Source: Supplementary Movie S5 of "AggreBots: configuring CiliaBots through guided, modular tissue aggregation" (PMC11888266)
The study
The authors grow spheroids from human airway basal stem cells and differentiate them into "CiliaBots", mini-tissues with cilia on their outer surface. They join spheroids, from non-diseased (ND) donors or from cells with CCDC39 mutations that make cilia immotile (PCD), and test how shape and cilia distribution relate to motility.

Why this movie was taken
It shows a UniBot, a CiliaBot made from one unmerged spheroid, here from ND cells (called "H" in the supplement file); a separate movie shows a PCD UniBot. Mature CiliaBots (21–28 days) were placed in flat-bottom 96-well plates and recorded at 5 frames per second by transmitted light, without fluorescence. The left panel appears to be the plain video and the right the same video with the computed "path-and-extent" overlay: a line traces the centroid, and green bars mark the major axis every 30 s. The bars are drawn by software. Playback speed, total duration, scale and this UniBot's cell number are not stated for this movie; the paper does not identify other objects in the field.

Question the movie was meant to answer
Does a single-spheroid ND UniBot change position or orientation when free on a flat surface, and if so, in what pattern?

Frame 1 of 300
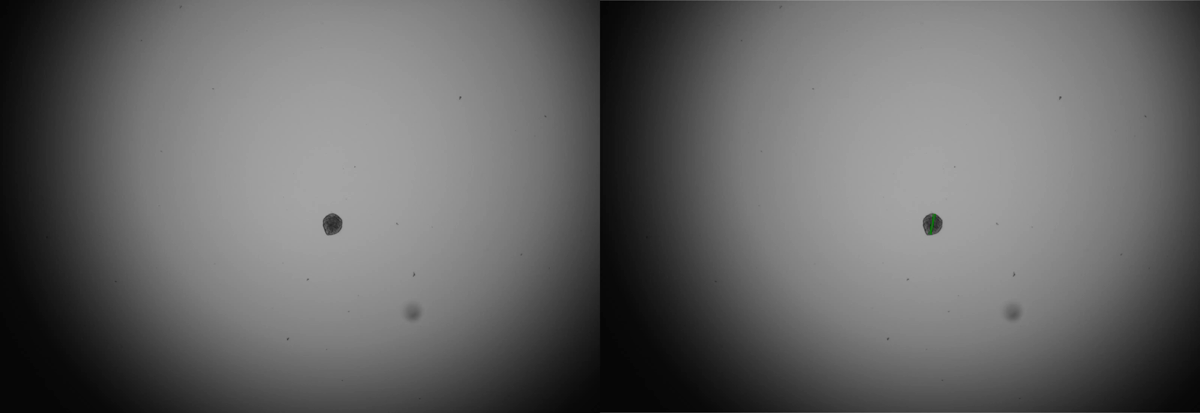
The UniBot is a small living ball of human airway epithelium, grown from basal stem cells that have differentiated so that multiciliated cells face the surrounding medium. In airway epithelium generally, each such cell carries scores to hundreds of motile cilia, whose axonemal dyneins burn ATP to slide microtubule doublets and bend the shaft in an asymmetric stroke. In the lung this drives mucus; on a free spheroid the same strokes push on the medium and the tissue recoils. Net travel or turning depends on how cilia are distributed and aligned: evenly opposed forces cancel, while an imbalance leaves thrust or torque. These non-diseased cells should have working CCDC39, which helps set the axonemal repeat that docks inner dynein arms, so the movie tests whether one unmerged spheroid's cilia add up to directed motion, rotation or neither.

At the start the tissue is compact and intact, a dense body with a smooth, continuous margin. It is nearly round but drawn into a blunt corner on one side, an asymmetry that gives its orientation a readable landmark. Individual cilia are not resolved, and one frame cannot show beating or movement. The scattered specks nearby may serve as references for any flow or drift.

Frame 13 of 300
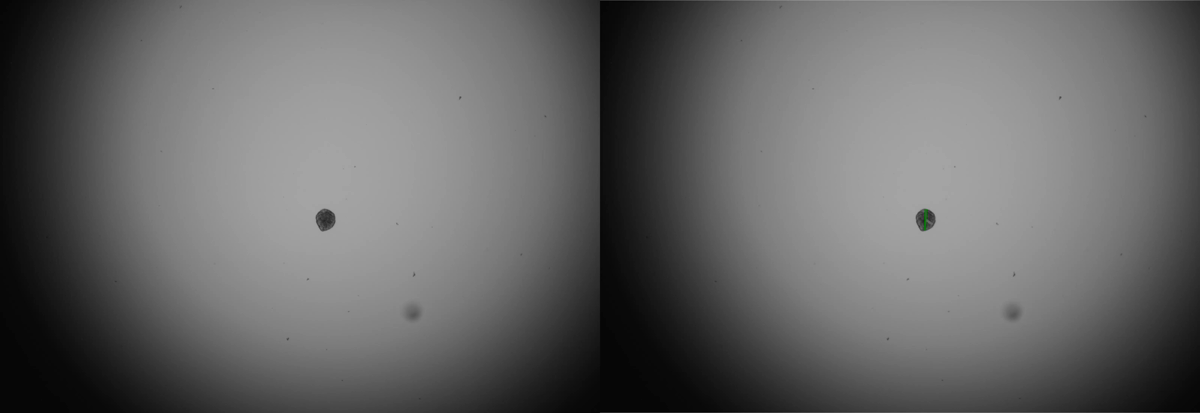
The UniBot is now gliding, so its cilia appear to leave a net thrust rather than cancelling out. It has shifted by about 0.4 of its diameter at a nearly even pace along an almost straight line. The prominent specks around it stayed put, which rules out drift of the stage or camera. They may be stuck to the well floor, though, so a gentle current carrying only the tissue is not excluded.

The spheroid's outline barely changes, so it is not crawling by deforming. At this size viscosity dominates and coasting is negligible, so steady travel needs continuous force, probably many unsynchronised beats averaging into a constant push.

Its blunt corner lies to the side of the path rather than leading or trailing, and has already swung by about eight degrees. The ciliary forces, or uneven drag on the well floor, therefore seem to leave a small torque as well as thrust. The direction of thrust probably reflects where cilia sit and how they are aligned more than the visible body shape.

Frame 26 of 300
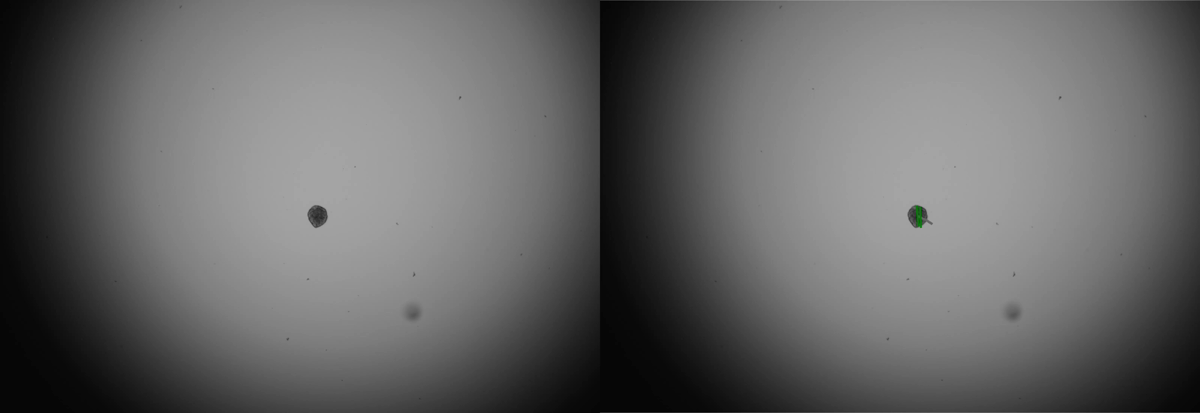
The UniBot's cilia appear to be delivering the same push as before. It covers a further stretch of a little under half its diameter, at similar speed and on almost the same line, with no pause or reversal. With almost no inertia to carry it, this suggests that the imbalance among its ciliary forces persists rather than being a brief burst from a few cells. The prominent neighbouring specks still do not move, but a current acting on the tissue alone remains possible.

The blunt corner swings by about another eight degrees in the same sense, still beside the path, while the outline keeps its form. The small torque therefore persists too, left either by the cilia or by uneven drag against the well floor. Thrust fixed to the body should turn with it, and the path has indeed begun to bend the same way, though by less than ten degrees so far, which is too little to judge the link.

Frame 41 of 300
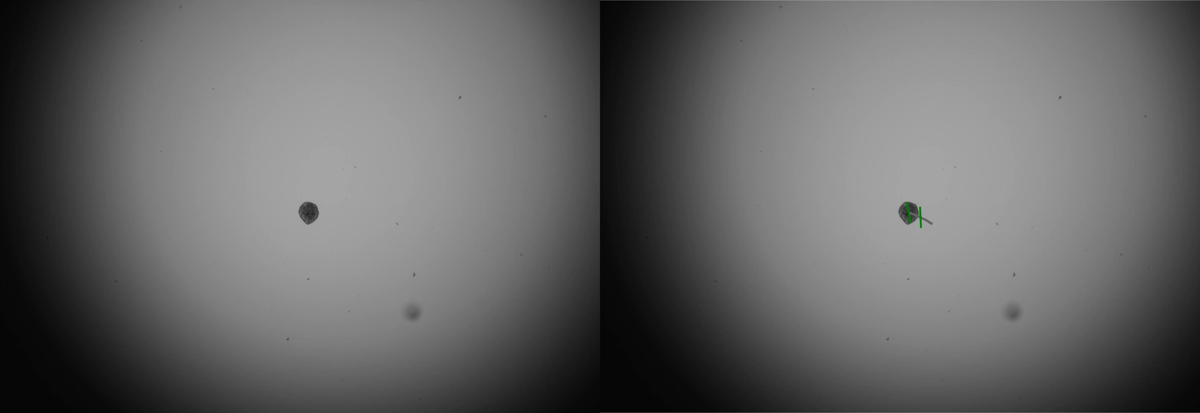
The UniBot's cilia still seem to leave the same steady net thrust. The spheroid glides a little under half its diameter further, in small, even steps with no pause, surge or reversal, while the prominent specks around it stay in place. Across the three intervals, this even pace suggests that many ciliated cells are contributing, since a few cells starting and stopping would probably make the motion jerky.

The slow turn continues as well. The blunt corner swings about five degrees more, a little over 20 degrees in all, and the path has bent by a similar amount, some 15 to 20 degrees from its first heading. Body and heading turning the same way by like amounts is what thrust fixed to the tissue would produce, with a weak torque from unevenly placed or aligned ciliated cells. Uneven drag on the well floor could supply that torque, and a curved current carrying the tissue is not excluded. The outline holds, so there is no sign of crawling.

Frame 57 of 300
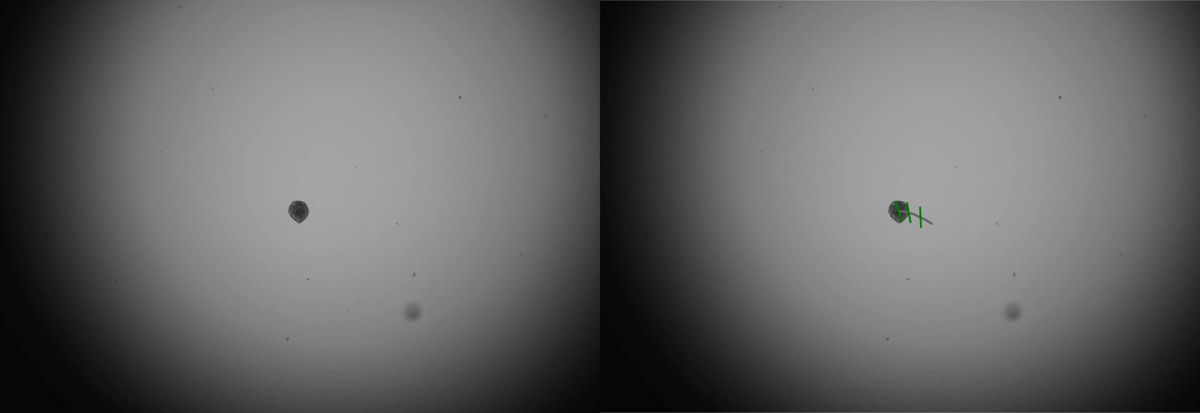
The UniBot's cilia still leave a persistent net thrust, and the spheroid glides about half its diameter further with no pause or reversal. Its course keeps bending gently: the traced path, oblique at first, has flattened, with recent travel some 25 degrees off the original heading.

The blunt corner stays beside the path and swings about nine degrees further in the same sense as the bend, about 30 degrees since the start. The software's axis bars agree, though axis fits are unreliable on so round a body. The cilia probably leave a weak torque along with the thrust, so that body and thrust turn slowly together. That favours body-fixed propulsion over a straight current, but a curved current or uneven drag against the well floor could also bend the path. The tissue keeps its outline.

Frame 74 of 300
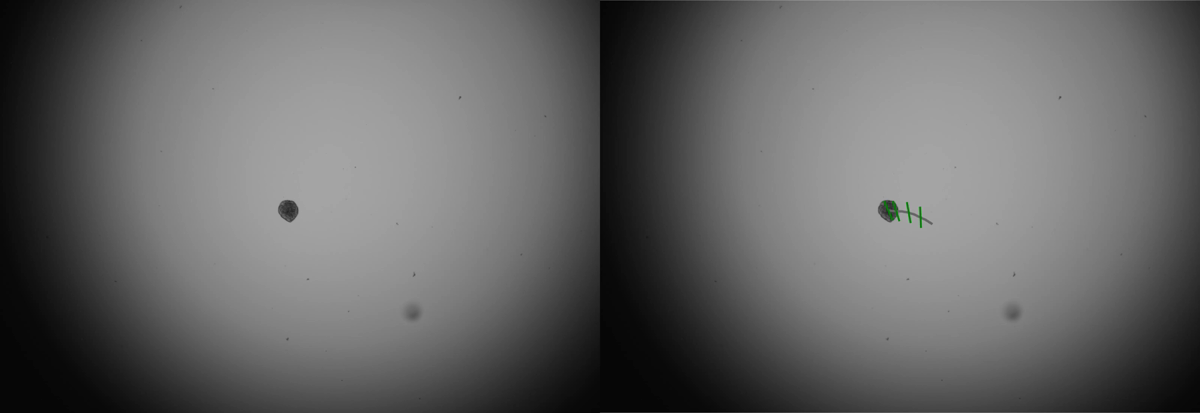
The UniBot's cilia continue to leave a steady net thrust, carrying the tissue about half its diameter further in small, even steps while the prominent specks stay put. The software's axis bars, drawn every 30 s, are spaced by roughly 0.6 of a diameter, so the glide covers about that distance per 30 s.

The path keeps its gentle bend, with the blunt corner beside it, about ten degrees behind the perpendicular. Successive bars lean further in the same sense as the bend, and the corner itself swings about five degrees that way. This modestly strengthens the idea of a weak, persistent ciliary torque that turns body and thrust together, probably because the ciliated cells are unevenly distributed or aligned. Uneven drag on the well floor could produce the same turn, and a curved current is not excluded. The margin stays intact and keeps its form, again giving no sign of crawling.

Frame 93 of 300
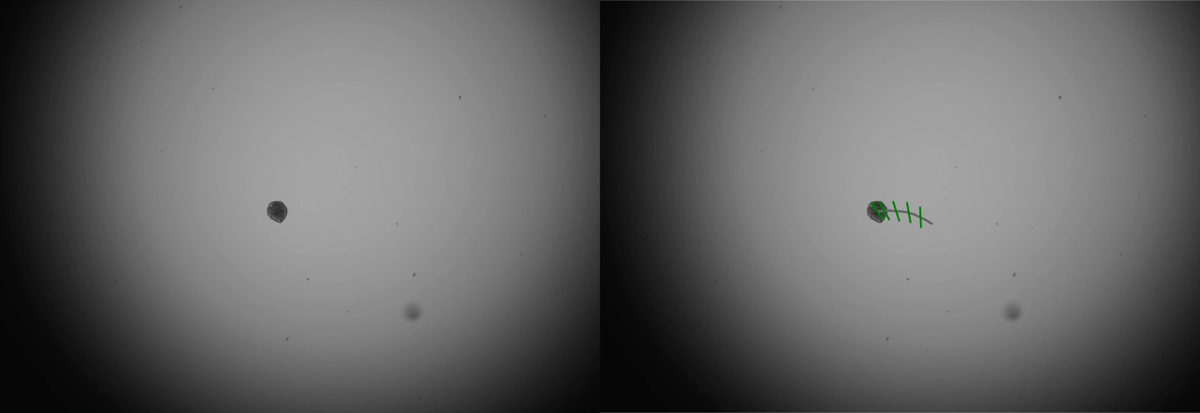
The UniBot's cilia still deliver an unbroken net thrust, moving the tissue about half its diameter further with no pause or reversal. Its pace is close to that of the last interval but has slipped by roughly 15% since the start, so the net push may be weakening slightly or the drag rising.

The gentle turn continues in the same sense. The rise across the field has ended, and the path now just begins to dip, roughly 40 degrees from its first heading. The blunt corner swings about eight degrees further that way and stays about ten degrees behind the perpendicular to the path, as it has from the start. Because heading and body turn together by small, comparable amounts, I read the thrust as probably fixed to the tissue, with a weak torque from unevenly placed or aligned ciliated cells slowly rotating both. If this persists, the path should close into a wide arc. Asymmetric friction on the well floor or a curved current could still contribute.

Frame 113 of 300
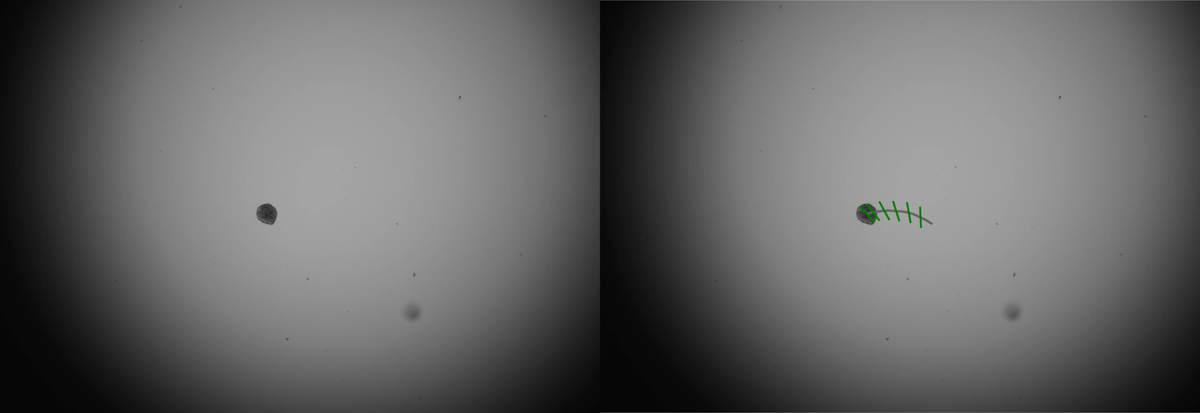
The UniBot's cilia still leave both a net thrust and a torque. The spheroid glides about half a diameter further without pausing, though this takes slightly longer than before, and its pace is now about a fifth below the start. Its path clearly dips, roughly 50 degrees in all from its first heading. The blunt corner swings by about 12 degrees in the same sense and keeps its place about ten degrees behind the perpendicular to the path, with the margin unchanged, so the tissue is rotating rather than reshaping.

Heading and body continue to turn together at similar rates, which further supports thrust that is probably fixed to the tissue. Taken over the path so far, the curve would close into a circle with a radius of three to four body diameters, and the latest stretch is a little tighter. The thrust would then be strong relative to the torque, as expected if ciliated cells are slightly uneven in number or alignment around the surface. Uneven friction with the well floor could still supply the torque. A straight uniform current now explains the motion poorly, but a swirling one remains possible.

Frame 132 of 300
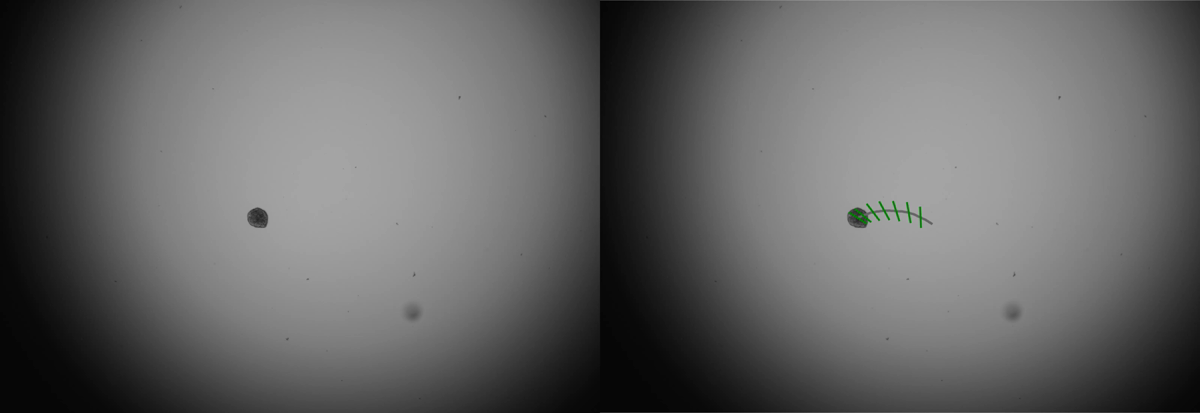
The UniBot's cilia keep pushing and turning the tissue. It glides a little under half its diameter in even steps with no pause, at a pace now about a quarter below the start. The descent steepens, bringing the total change of heading to roughly 60 degrees, and the blunt corner swings about another 12 degrees in the same sense. With travel slowing while rotation quickens, the arc tightens to a radius of about two and a half to three diameters over the last intervals.

The corner keeps a nearly constant angle to the direction of travel, about ten degrees behind the perpendicular. This is what a thrust locked to the body would produce, and probably means that the cells generating it hold a stable placement and beat direction over this period. The outline is unchanged apart from its rotation, so the tissue is not rolling like a ball.

Most specks are still, but one faint speck on the inside of the curve, nearly three diameters from the tissue, has crept about 0.4 of a diameter since the start. The medium there is not quite still, whether from the cilia's own flow or a background current, so a current could still contribute to the turn, as could floor friction.

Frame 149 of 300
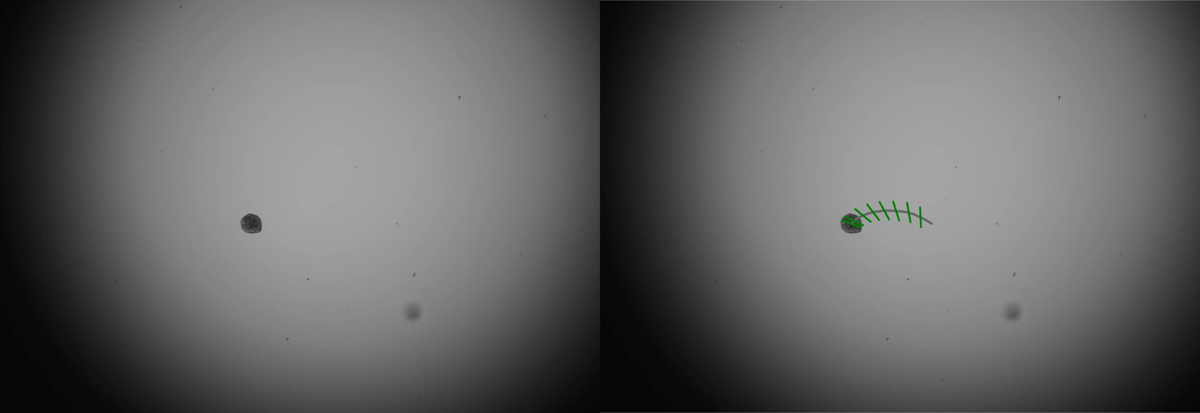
The UniBot's cilia still leave both thrust and torque, and the path is turning more tightly than before. It glides about 0.4 of its diameter with no pause, at a pace close to that of the last interval, down a steeper slope that brings the total change of heading to roughly 80 degrees. Over this interval and the last, that suggests an arc with a radius of between one and two and a half diameters, against three to four for the first part of the path.

The tightening has two parts. The tissue now travels about a quarter more slowly than at the start, and its body rotates about half as fast again as it did in the second minute, so weaker net thrust and stronger net torque probably both contribute. A change in how ciliary pushes cancel could do this, and so could uneven contact with the well floor. The blunt corner swings about 11 degrees in the same sense, while the heading turns by more, so the corner now lies almost perpendicular to travel. The outline is unchanged, so there is no visible roll to account for it.

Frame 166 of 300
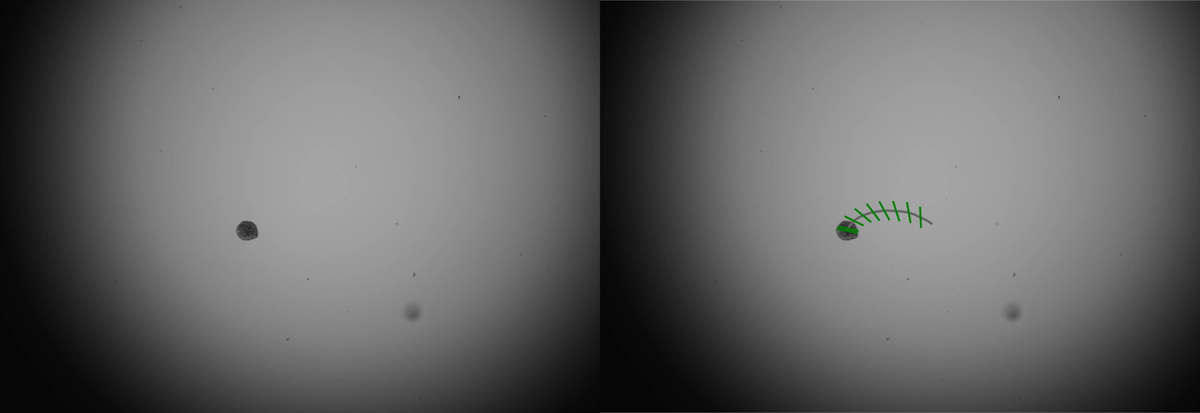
The UniBot's cilia keep supplying thrust and torque, and the tissue curves on at a radius of roughly two diameters. The spheroid glides about 0.4 of its diameter in small, even steps without pausing, at the slowest pace so far, more than a quarter below the start. Its descent steepens until the total change of heading passes a right angle, at roughly 90 to 100 degrees.

The blunt corner swings about ten degrees in the same sense and now points almost exactly perpendicular to travel, where earlier it lay some ten degrees behind. The heading has therefore turned a little further than the body since the bend tightened. Thrust is still broadly tied to the tissue, and simple transport by a straight current remains a poor explanation, but the direction of push has probably shifted slightly within the body, or floor drag or a current has deflected it. The lower speed fits weaker net thrust or greater drag. The margin remains intact and unchanged, so any roll must be very small.

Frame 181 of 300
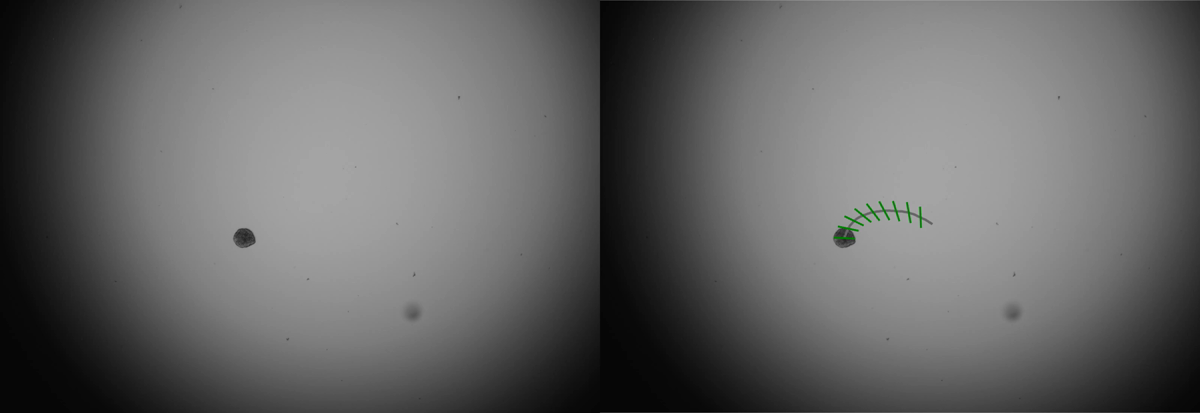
The UniBot's cilia still supply a continuous thrust and the tissue keeps curving the same way. It glides a little under 0.4 of its diameter in even steps and is now descending steeply, so its total change of heading is just past a right angle, at roughly 100 to 105 degrees. The pace is no slower than in the last interval but is still about a quarter below the start, and the newest axis bars sit closer together than the earliest. The slowing has therefore levelled off. It could reflect weaker ciliary push, a shift in how the pushes cancel, or greater drag on the well floor.

The blunt corner swings about eight degrees, matching the turn in heading, and stays close to perpendicular to travel. That again fits a thrust carried round with the body. The margin shows no reshaping.

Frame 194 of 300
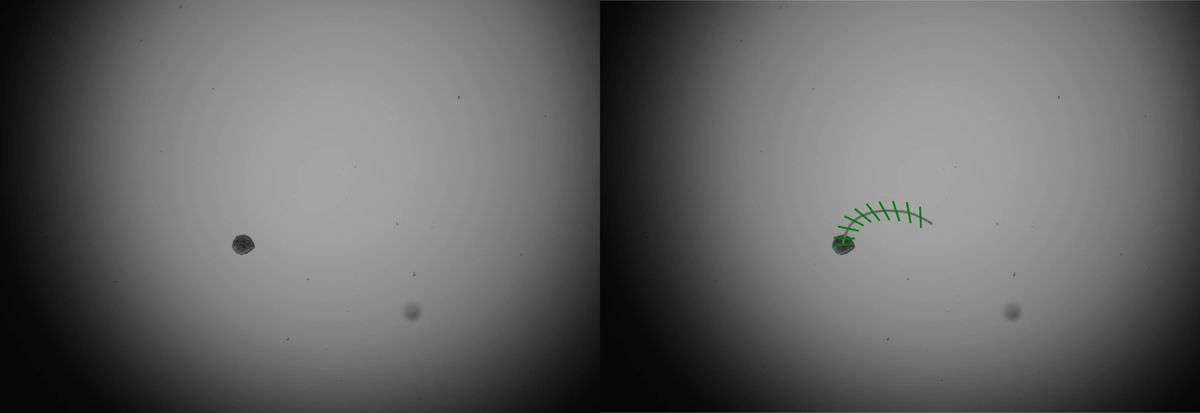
The UniBot's cilia still push and turn the tissue together, with no sign that the earlier loss of thrust is continuing. It glides about a third of its diameter in even steps, with no pause. Allowing for the shorter interval, that matches the previous pace. It now travels almost straight down the field, a total heading change of roughly 115 degrees.

The blunt corner swings about nine degrees in the same sense, a little less than the heading, and now sits at or slightly ahead of the perpendicular to travel. Early in the movie it lay about ten degrees behind, so the direction of travel has slowly shifted relative to the body even as the two turn together. The thrust is thus largely, but not rigidly, fixed to the tissue: the balance among ciliary patches may have changed slightly, or floor drag or a current may be deflecting the path. The turn suits a radius of about two diameters, and the outline shows rotation, not reshaping.

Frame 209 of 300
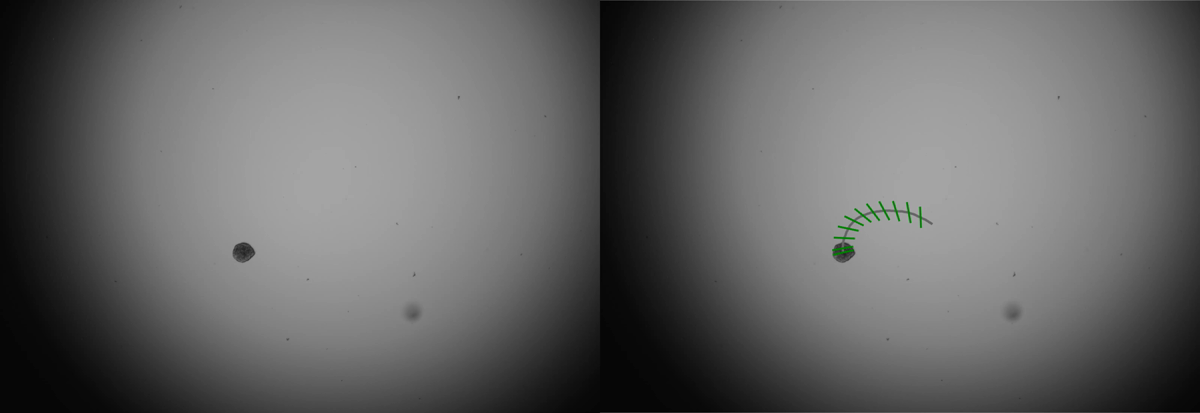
The UniBot's cilia keep a steady net thrust and a torque of the same sense. The tissue glides a little over a third of its diameter in even steps without pausing, at the pace of the last two intervals. It heads straight down the field, just starting to veer to the other side, for a total heading change of roughly 125 to 130 degrees.

The blunt corner swings about eight degrees in the same sense and now lies some ten degrees ahead of the perpendicular to travel. The heading has again turned a few degrees more than the body, continuing the slow shift in the direction of push relative to the tissue. The turn still suits a radius of about two diameters, with no clear tightening or easing, so the balance of torque to thrust seems settled. A stable imbalance among ciliated patches is the likelier explanation, with floor drag as an alternative. The outline stays unchanged.

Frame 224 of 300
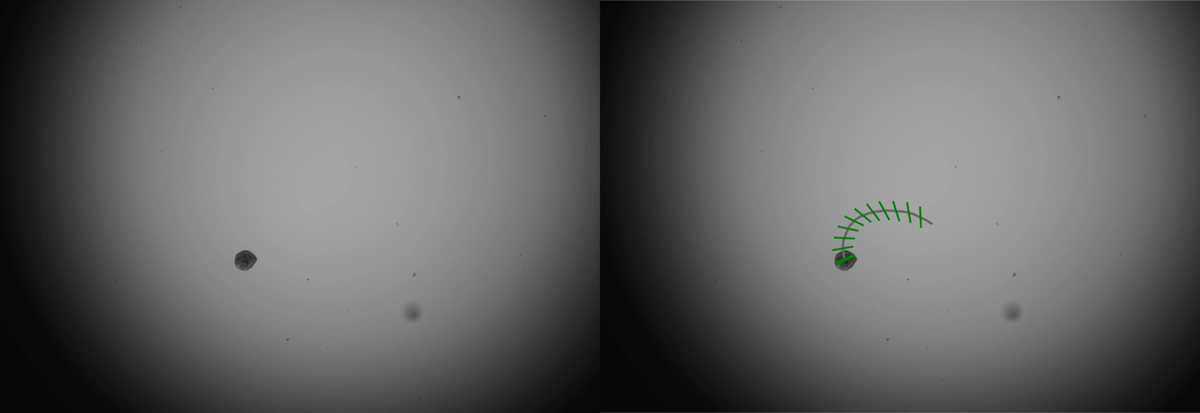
The UniBot's cilia still supply continuous thrust and a torque of the same sense, so the tissue has begun to curl back toward the side it started from. It glides about 0.4 of its diameter in even steps, at a pace equal to or slightly above that of the last interval, so the slow weakening of thrust seen earlier does not continue here. The veer is now clearer: travel runs about 15 degrees past straight down, for a total heading change of roughly 140 degrees.

The blunt corner swings about 11 degrees in the same sense, matching the heading, and stays about ten degrees ahead of the perpendicular to travel, as largely body-fixed thrust predicts. A turn of this size suits a radius of roughly two diameters, as before, so the ratio of torque to thrust is holding. Uneven floor drag could still contribute. The outline remains unchanged.

